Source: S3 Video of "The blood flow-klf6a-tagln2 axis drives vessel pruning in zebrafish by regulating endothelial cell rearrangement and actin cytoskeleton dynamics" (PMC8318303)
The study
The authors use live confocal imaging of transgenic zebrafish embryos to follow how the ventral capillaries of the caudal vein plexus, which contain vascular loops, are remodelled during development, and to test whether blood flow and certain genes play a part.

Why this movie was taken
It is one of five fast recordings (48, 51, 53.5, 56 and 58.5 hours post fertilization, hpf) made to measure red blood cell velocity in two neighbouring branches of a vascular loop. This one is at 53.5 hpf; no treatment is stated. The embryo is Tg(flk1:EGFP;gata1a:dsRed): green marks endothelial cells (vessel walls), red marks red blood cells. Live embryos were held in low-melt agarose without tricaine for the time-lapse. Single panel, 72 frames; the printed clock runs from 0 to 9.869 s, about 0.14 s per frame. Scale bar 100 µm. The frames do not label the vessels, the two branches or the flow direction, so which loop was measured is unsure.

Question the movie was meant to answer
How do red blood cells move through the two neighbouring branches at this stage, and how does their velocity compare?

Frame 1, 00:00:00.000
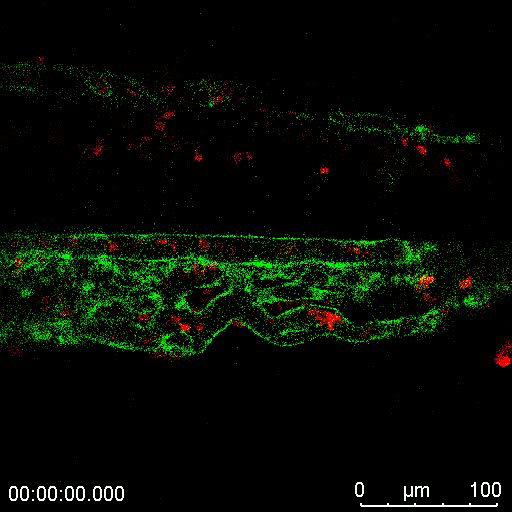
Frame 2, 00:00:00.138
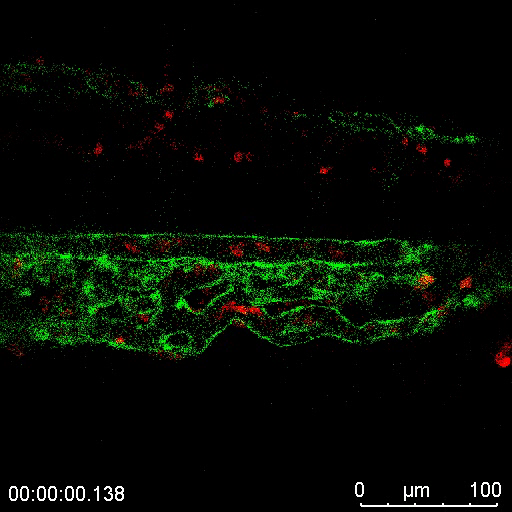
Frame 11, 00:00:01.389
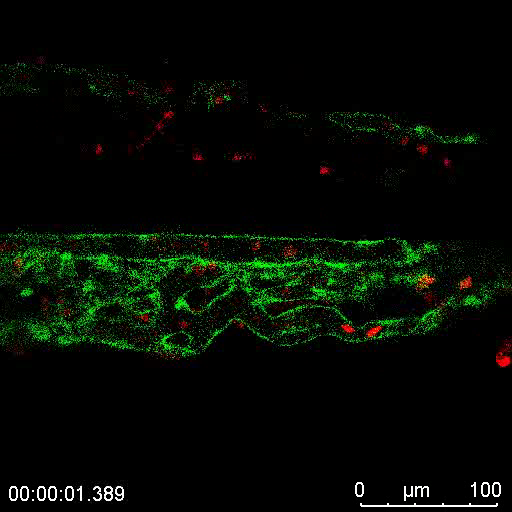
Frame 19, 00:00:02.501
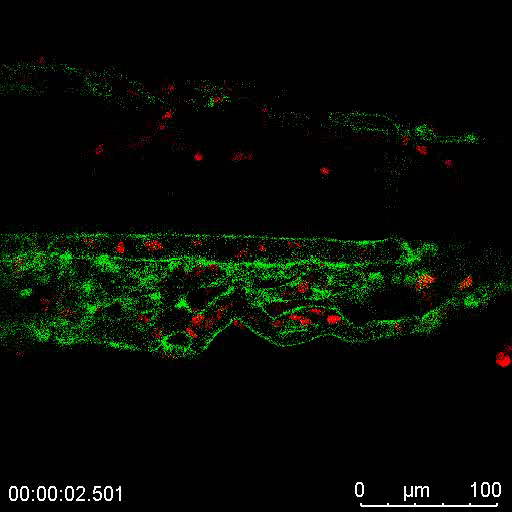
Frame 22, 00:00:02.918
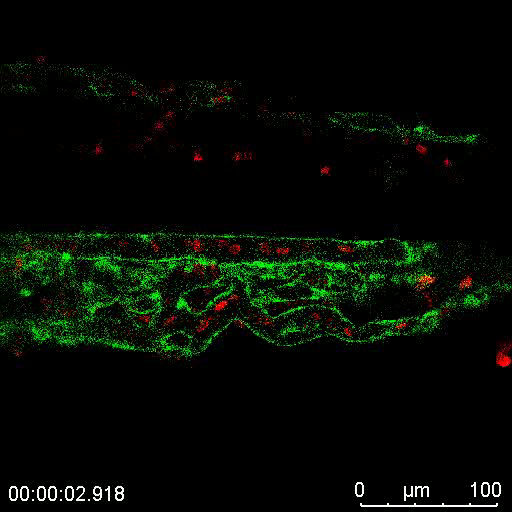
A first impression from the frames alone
The ventral arm still has a lumen but carries no red cells, a likely intermediate state before it closes. In the frames, the flk1:EGFP walls still enclose a visible space on the ventral side of the partition. Repeated groups of red cells use only the arch side, and no clear cell enters the ventral arm in 9.9 s. My comparison with the sister recordings has cells in both arms at 51 hpf and endothelium interrupting the ventral arm at 56 hpf. Loss of red cells would then come before loss of lumen. Inference: plasma may still flow there (plasma skimming), or flow may already have stopped. These predict different wall shear and different blood viscosity, so they matter for what signals pruning. The loop is unlabelled and a single plane may miss cells.

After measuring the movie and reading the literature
Doomed vessel arm nearly empties before closing
In one blood-vessel loop about to lose its lower arm, that arm is still open but red blood cells almost never enter it in the imaged plane, a step that the source paper largely plots and that an earlier study of the same vessels already describes.

The tests that would settle the finding cannot be run: no plasma marker, no fast volumes and no recording between 53.5 and 56 hpf are among the files. The first reader's refuting condition, red cells in another focal plane, is met by the paper's own figure.

A loop in the zebrafish caudal vein plexus has two arms, and the ventral one will disappear. The first reader saw an open ventral arm without red cells at 53.5 hpf. What is seen is close to this. The averaged green channel shows a ventral wall, a separate partition and an unfilled gap of about 5-8 µm. The body of the arm has a red cell in 0 of 72 frames, against 61 of 72 in the dorsal box. No dim passing signal appears either (0 of 72). The same measurement does find cells in this arm at 48 and 51 hpf. Across the five movies ventral signal runs fall 19, 4, 1, 0, 0, and endothelium bridges part of the arm at 56 hpf.

The absolute claim fails. In frame 13 one red body sits under the partition at the upstream end. The paper's 53.5 hpf image shows several red streaks in the lower branch, and its plot has two lower-branch cells at about 78 µm/s. The arm is cell-poor, not cell-free. I cannot say from this movie where those cells pass: the missing out-of-focus signal counts against a pure plane effect, and intermittent passage would fit both records. The step from 51 to 53.5 hpf alone is not significant (p=0.35), and planes are not matched between stages.

The wider order, red-cell loss before loss of the vessel, is in the paper: the lower branch is still about 8 µm wide when red-cell speed is zero at 56 hpf, and has regressed at 73.5 hpf. Figs 1, S1, S2 and S3 add nothing for this loop at this stage. PMC8220266 describes red-cell depletion, then stenosis and regression, in the same vascular bed, and names plasma skimming. Weak perfusion before regression is described in the eye (PMC3795766).

Untested here: why cells avoid the arm, whether plasma moves in it, and whether cell loss causes closure. The claim covers one loop in what appears to be one embryo. It is a real but overstated view of a known process, and I score it low.

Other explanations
1. Fully cell-free arm still carrying plasma during this recording. FOR: open lumen, 0 of 72 frames with a cell or dim signal in the arm body. AGAINST: frame 13; Fig 2C streaks; Fig 2E n=2. About 10%. The stack and the movie may be minutes apart, so intermittent passage would reconcile both.
2. Flow already stopped at 53.5 hpf. FOR: same absence. AGAINST: Fig 2E speed about 78 µm/s and streaks. About 5%.
3. Only a focal-plane effect with normal traffic. FOR: single plane; streaks in the paper's image. AGAINST: no dim passing signal; authors measured 2 lower against 8 upper cells; decline across five movies, though planes are not matched. About 14%.
4. Detection or display artefact. AGAINST: the same measure finds cells in the dorsal arm here and in the ventral arm at 48 and 51 hpf. About 1%.

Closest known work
Nearest: PMC8220266 (opened in passages). Live imaging of the zebrafish caudal vein plexus shows intermittent and complete red-cell depletion of segments, then stenosis and regression; simulations of mouse retina name plasma skimming as the cause and argue through viscosity and wall shear. Same bed, order and idea. Different: that paper is not a five-stage series of one two-arm loop. Left as new here: only the exact stage in this one loop, which the source largely plots.
PMC8318303 (source, opened): same loop.
PMC3795766 (passages): eye vessel minimally perfused before regression.
PMC4401649 (passages): type II pruning keeps the lumen until late; type I collapses first.
PMC3419171 (passages): plasma beads in brain segments before pruning, so the tracer test has a precedent.
PMC4401640 (passages): regression steps; low-flow segments lose cells.
PMC10706262 (abstract only): pillars in the caudal vein plexus.

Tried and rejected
Results against my reading: no dim out-of-focus cells in the ventral body (0 of 72); 51 vs 53.5 hpf fall not significant, p=0.35; 1:20 in-plane runs not different from the paper's 2:8 measured cells, p=0.24, though those were selected cells; at 51 hpf the ventral run count depends on ROI (4 along the centreline, 8 in the box). The 48 vs 53.5 hpf fall gives p about 2e-5, but runs are not independent and planes are not matched. At 48 hpf some dorsal-arm area is blocked by endothelium in this plane, so a dorsal count lower than ventral there is partly a plane effect.
Rejected: detector blindness (positive controls); threshold choice; a stationary red spot at 58.5 hpf was not counted.
Could not be run: plasma tracer motion, volume imaging, and a time of last cell.

